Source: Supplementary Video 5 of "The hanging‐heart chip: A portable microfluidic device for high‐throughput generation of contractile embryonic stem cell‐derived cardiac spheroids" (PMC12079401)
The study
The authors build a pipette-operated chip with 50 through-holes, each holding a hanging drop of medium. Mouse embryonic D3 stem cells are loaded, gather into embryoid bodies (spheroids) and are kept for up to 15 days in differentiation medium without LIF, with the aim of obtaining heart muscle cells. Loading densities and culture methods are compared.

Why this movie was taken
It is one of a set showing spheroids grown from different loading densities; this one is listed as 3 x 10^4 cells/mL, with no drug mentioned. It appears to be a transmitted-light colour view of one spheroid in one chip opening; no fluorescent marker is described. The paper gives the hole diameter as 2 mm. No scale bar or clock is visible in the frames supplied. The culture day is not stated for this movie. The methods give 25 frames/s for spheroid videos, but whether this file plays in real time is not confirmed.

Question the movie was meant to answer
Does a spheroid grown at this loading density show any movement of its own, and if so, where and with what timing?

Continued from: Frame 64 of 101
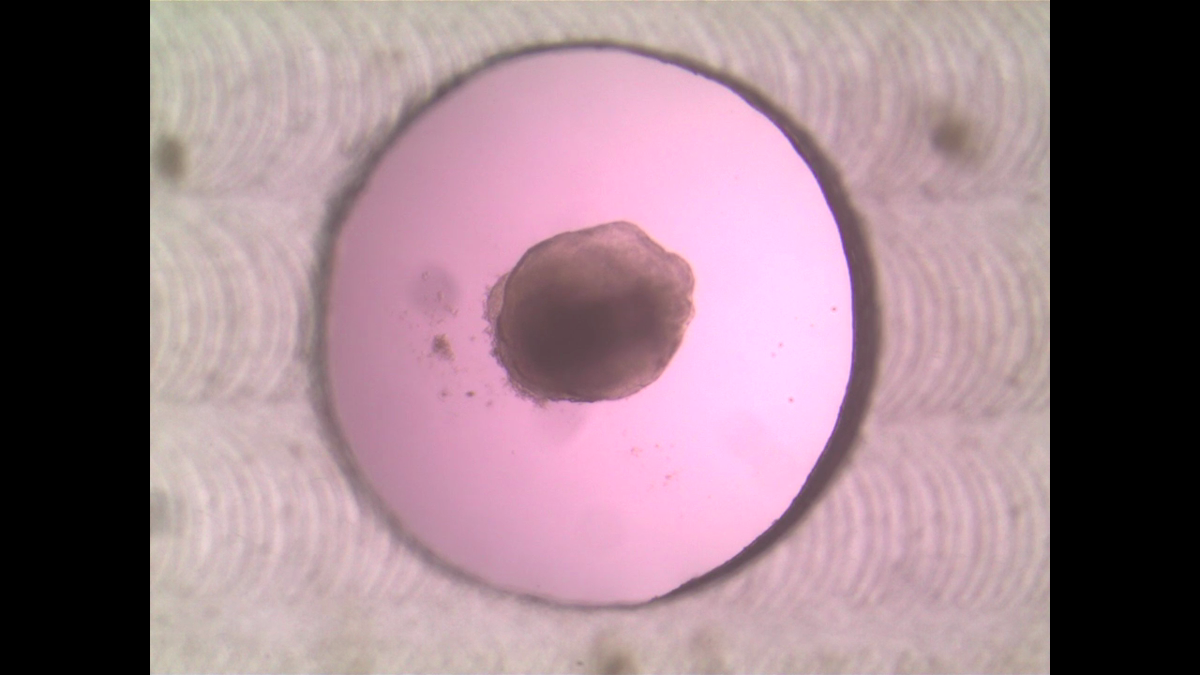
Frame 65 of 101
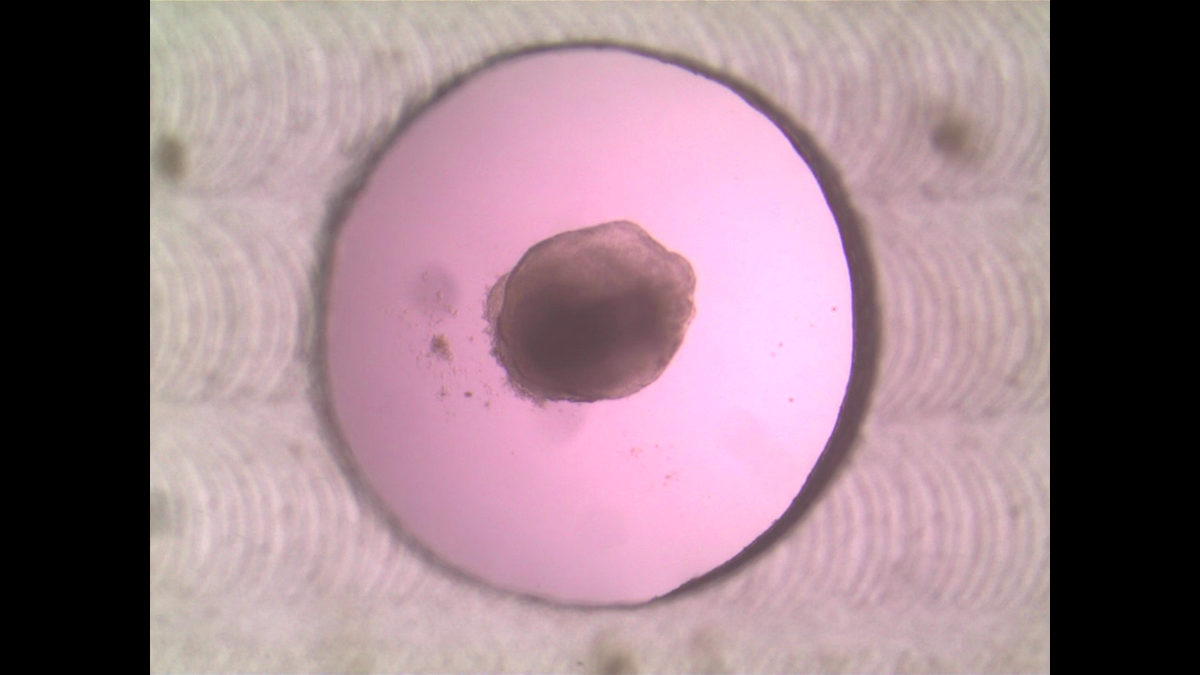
The embryoid body has relaxed. The shed cells are back out by about 7 to 8 µm and the lobes by about 4 µm, so both ends regain their resting positions within one frame. The rim stays fixed, and the two ends separate rather than drift together.

In the contracting cells, calcium would now be pumped back into the sarcoplasmic reticulum and exported by sodium-calcium exchange, letting crossbridges detach and the stretched tissue recoil. Cardiomyocytes normally take a tenth of a second or more to relax. A return completed within one frame is thus another sign that the frames are spaced more widely than 0.04 s.

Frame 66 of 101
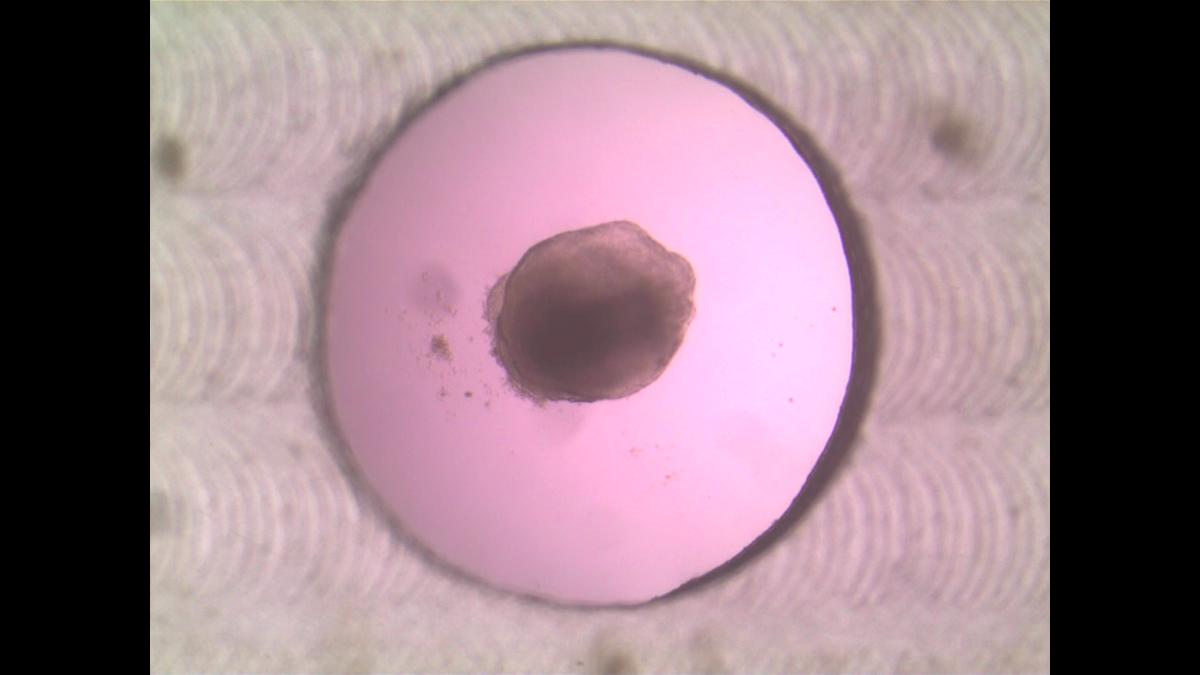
The embryoid body stays at rest. The lobes, the ragged flank and the shed cells keep the positions they reached in the previous frame, with no further recoil and no overshoot.

Relaxation was therefore complete, and the tissue holds the same resting length it has taken up after every earlier beat. During this rest, pacemaker cells would be depolarising toward the next threshold, which leaves no trace in a transmitted-light view. The lack of gradual recoil does not argue against cardiomyocytes; the frames are probably too far apart to show it.

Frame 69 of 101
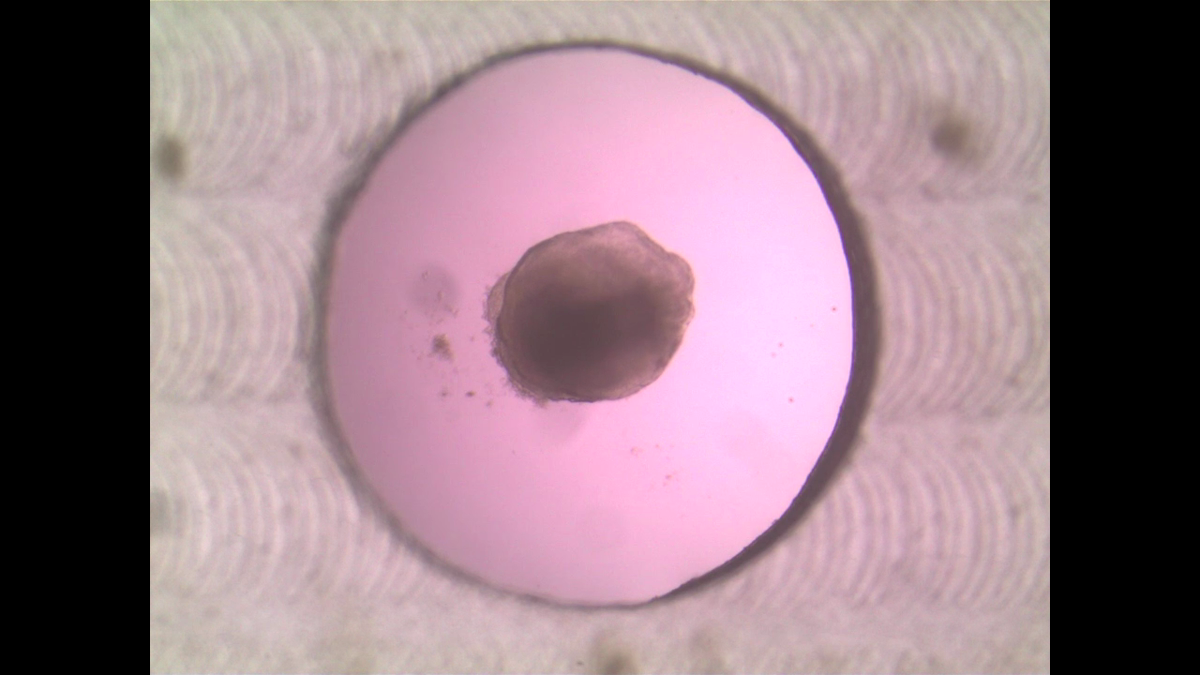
The embryoid body contracts again at frame 69. The shed cells move about 7 to 8 µm toward the tissue and the lobes about 4 µm inward, matching the beat five frames earlier; the rim and the particles below stay put. At frame 67 the shed cells may edge inward by under 1 µm, possibly the very edge of a beat that fell between frames.

The tissue margin itself shortens, most clearly along the lobes, so loose debris vibrating on its own does not explain this. The same size and direction in successive beats point to one coupled group of cardiomyocytes being activated almost completely each time, although the movie cannot show how the signal spreads.

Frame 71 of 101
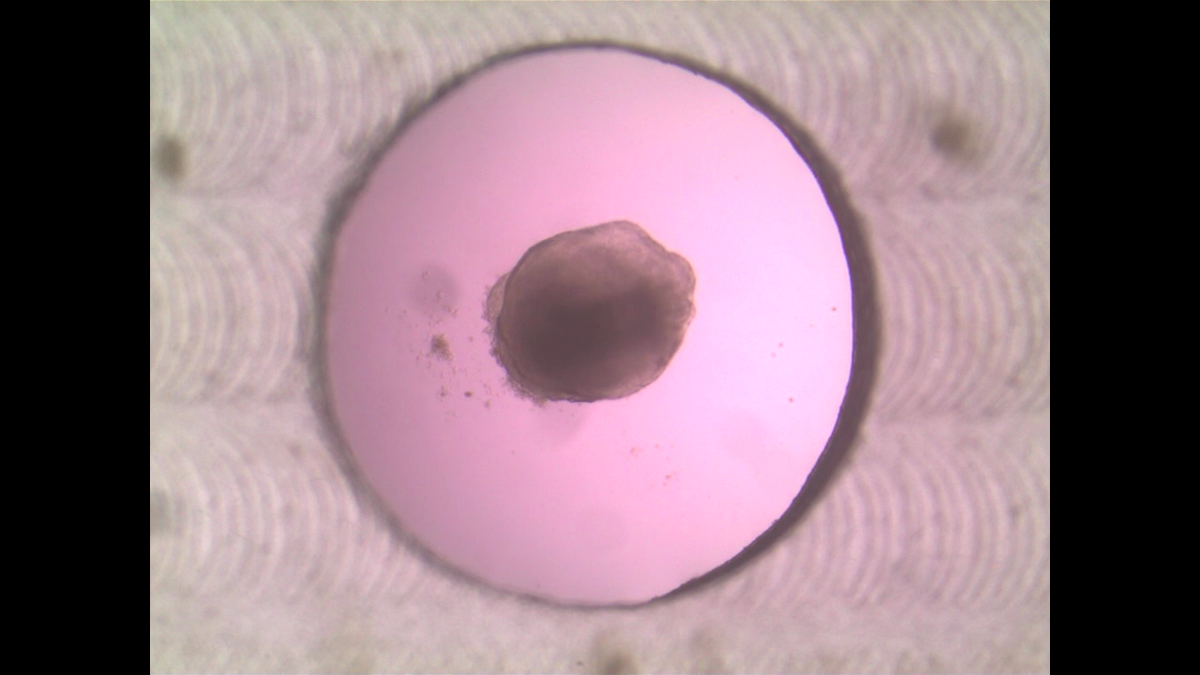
The embryoid body relaxes at frame 70 and remains at rest in frame 71. The shed cells return outward by about 7 to 8 µm and the lobes by about 4 µm, after which nothing moves further.

The outward movement of both ends is the recoil of passive tissue once cardiomyocytes have cleared their calcium and let go of their crossbridges. The movement of the drop rim is negligible, so vibration of the chip is not involved. The recovery to the same resting positions shows that each contraction deforms the mass elastically and leaves no lasting change in its shape.

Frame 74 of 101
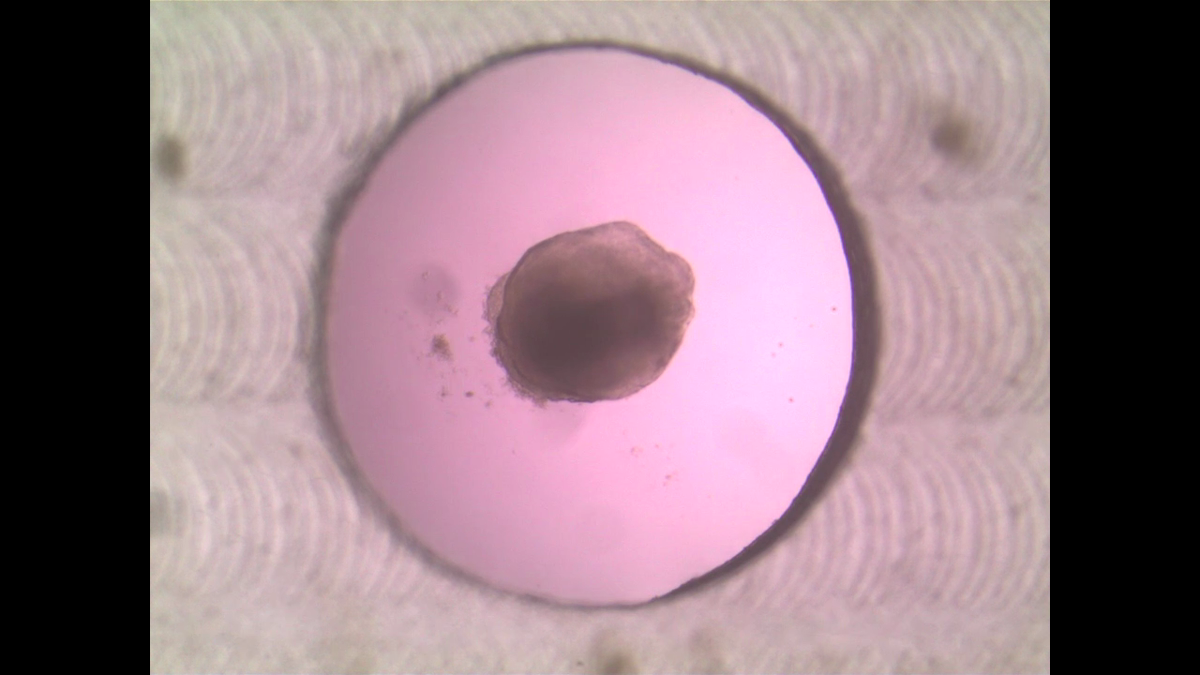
The embryoid body contracts at frame 74 after resting at frames 72 and 73. The lobes make their full inward move of about 4 µm, but the shed cells come in only about 4 µm, half as far as at frame 69.

The lobes are as far in as before, so the contraction has probably not weakened. This frame more likely catches the beat at a slightly different phase, when the lobes are near their peak and the shed cells are still on the way in or already on the way out. Such gradual change in balance between the ends is hard to explain by image encoding, but is expected when a regular beat slips slowly relative to the frames.

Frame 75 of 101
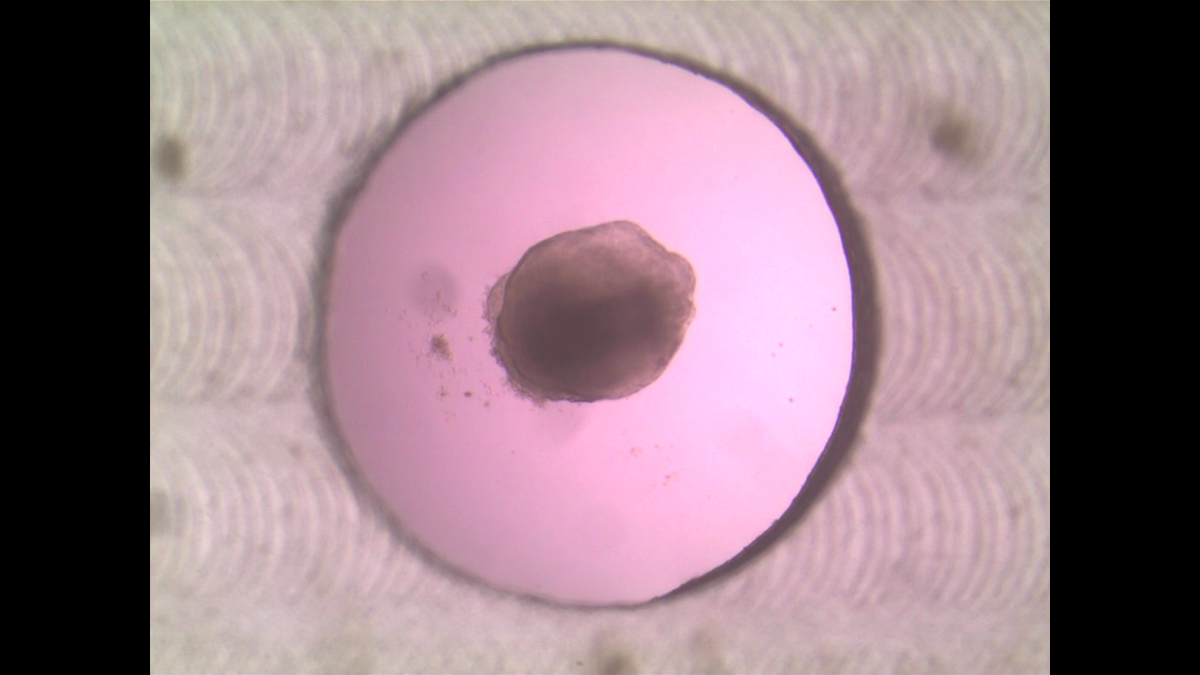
The embryoid body has relaxed again. The lobes and the shed cells each move about 4 µm outward, back to their resting positions, while the particles below the tissue and the chip rim stay put.

This is the recoil after the contraction in the previous frame: with sarcomeres released, the passive tissue spreads back along the line between the lobes and the ragged flank. The tissue widens only to its usual resting length. One frame is again enough for the whole return, so the time course of relaxation, which would report how quickly calcium is cleared, cannot be measured here.

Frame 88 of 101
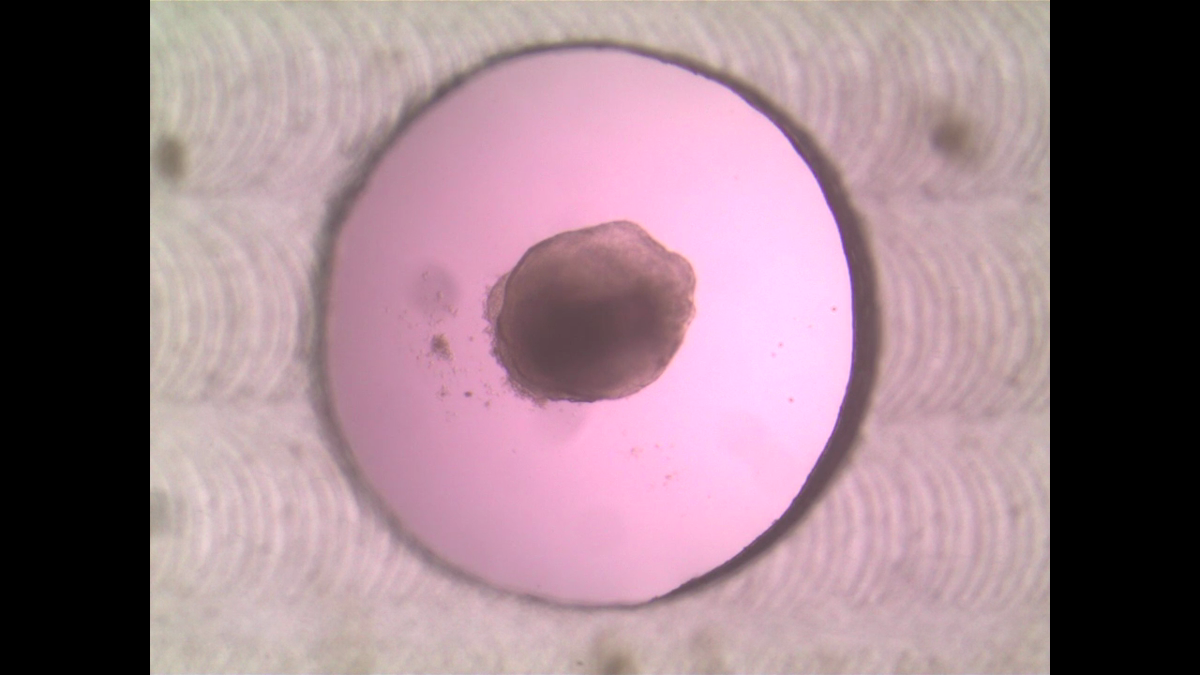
The embryoid body contracts five times in this stretch, at frames 77, 79, 82, 84 and 87, with rest between. Frames 77 and 82 show mainly the shed cells moving in; at frame 79 both ends move about 3 µm; at frame 84 only the lobes move, by about 1.5 to 2 µm; and at frame 87 the shed cells come in about 8 µm and the lobes about 3 µm.

As at frames 41 to 48, pulls two frames apart show the two ends at different phases. This is not a burst after a pause: the same regular rhythm accounts for both the even five-frame spacing before and the closer pairs now, because the beat has slipped relative to the frames so that both members of a pair become visible. The coupled cardiomyocytes thus probably keep a nearly constant rate. The partial pulls need not be weaker contractions.

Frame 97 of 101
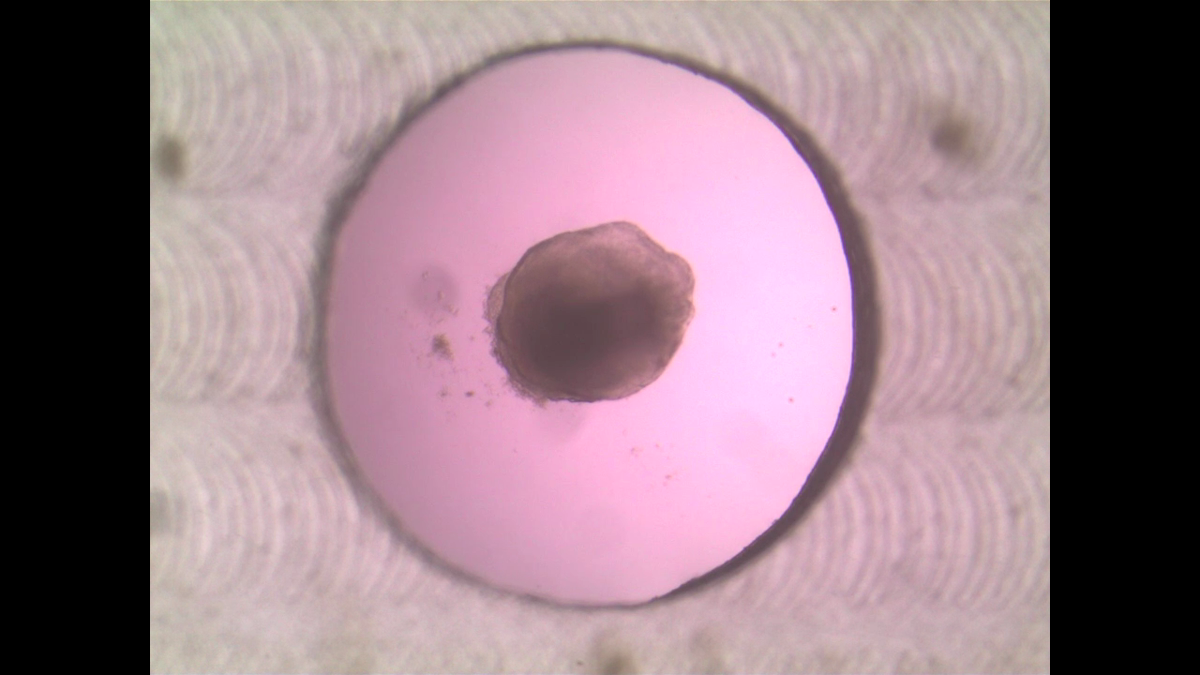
The embryoid body beats at frames 92 and 97, after resting from frame 88 with at most a trace of movement at frame 89. At frame 92 the shed cells move about 7 to 8 µm toward the tissue and the lobes about 4 µm inward. It then recoils and lies still from frame 93 to 96. At frame 97 the lobes again make their full inward move, while the shed cells come in about 5 µm.

The contraction keeps the same axis and almost the same size as in the first beats, so the cardiomyocyte group shows no sign of tiring over the recording. The tissue below the small side lobe does not darken steadily; its tone follows that of the medium, so thickening of contracting cells cannot be read from brightness. The displaced margin is the better evidence.

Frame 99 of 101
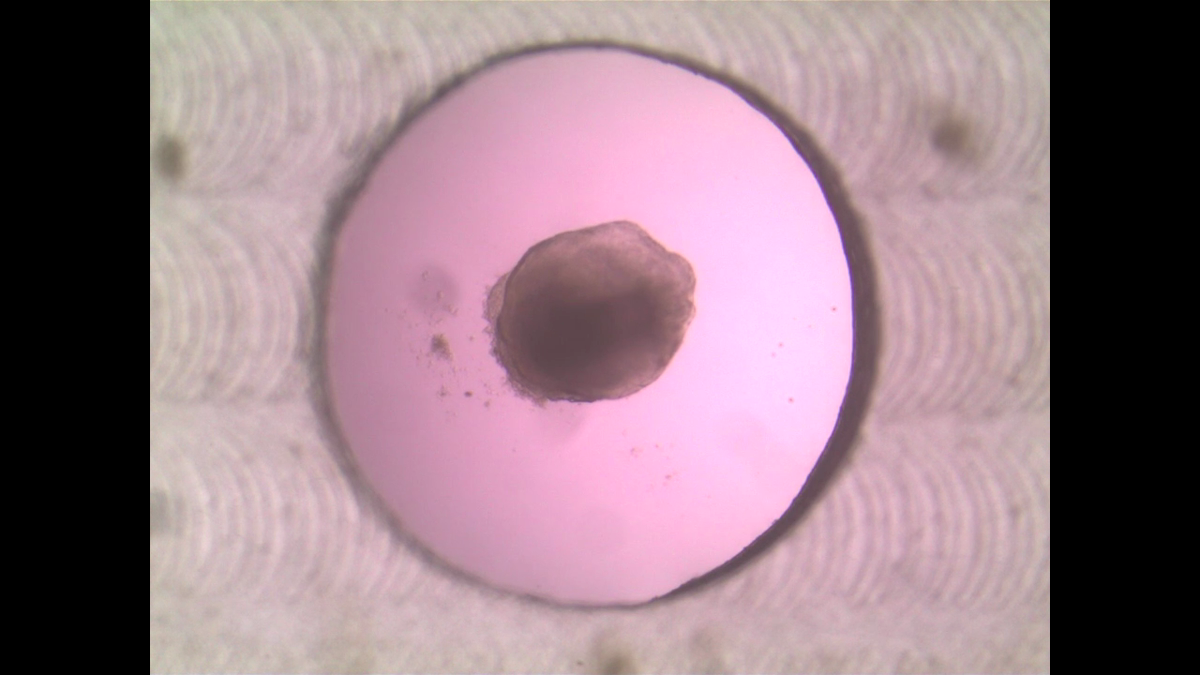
The embryoid body relaxes from the contraction at frame 97. By frame 98 the shed cells have moved about 5 µm outward and the lobes about 4 µm outward from the other end, and in frame 99 both hold still. The particles below the tissue and the chip rim have not moved with them.

The return takes one step, as after the earlier beats, and ends at the usual resting shape. Calcium reuptake and crossbridge detachment would have released the pull, leaving junctions and matrix to restore the tissue. The outward move is the second half of an ordinary beat, so it needs no separate or intermittent contractile source.

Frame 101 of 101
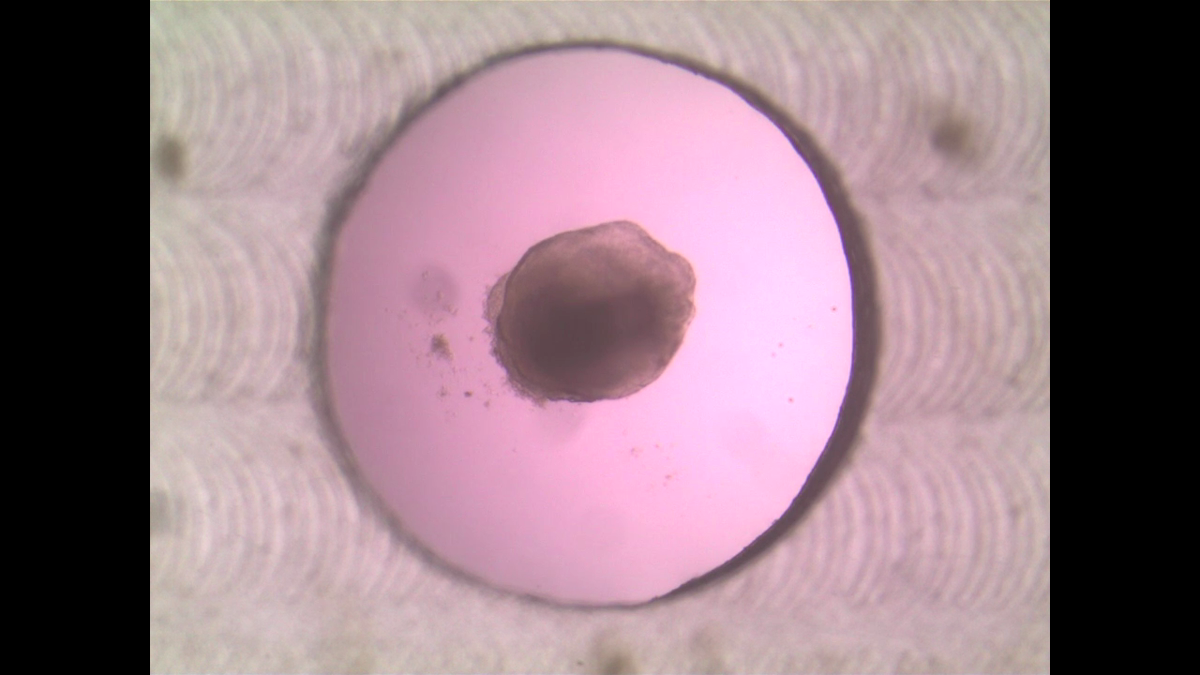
The embryoid body makes one more contraction and ends the movie at rest. At frame 100 the shed cells step about 5 µm toward the tissue while the lobes move only about 1.5 µm; in frame 101 both are back. This is the flank-dominated phase seen at frames 7, 28, 41 and 82.

To the last frame, then, the spheroid behaves as a mass carrying a spontaneously active, coupled group of cardiomyocytes. Visible contraction appears in about 29 of the 101 frames and at no more than about 4 µm along the lobes, so most of the tissue is probably passive or hidden in depth. The rhythm is regular relative to the frames, but its true rate and which end leads remain open. A recording with many frames per beat, together with calcium imaging, would settle both by showing where each transient starts and how fast it spreads.

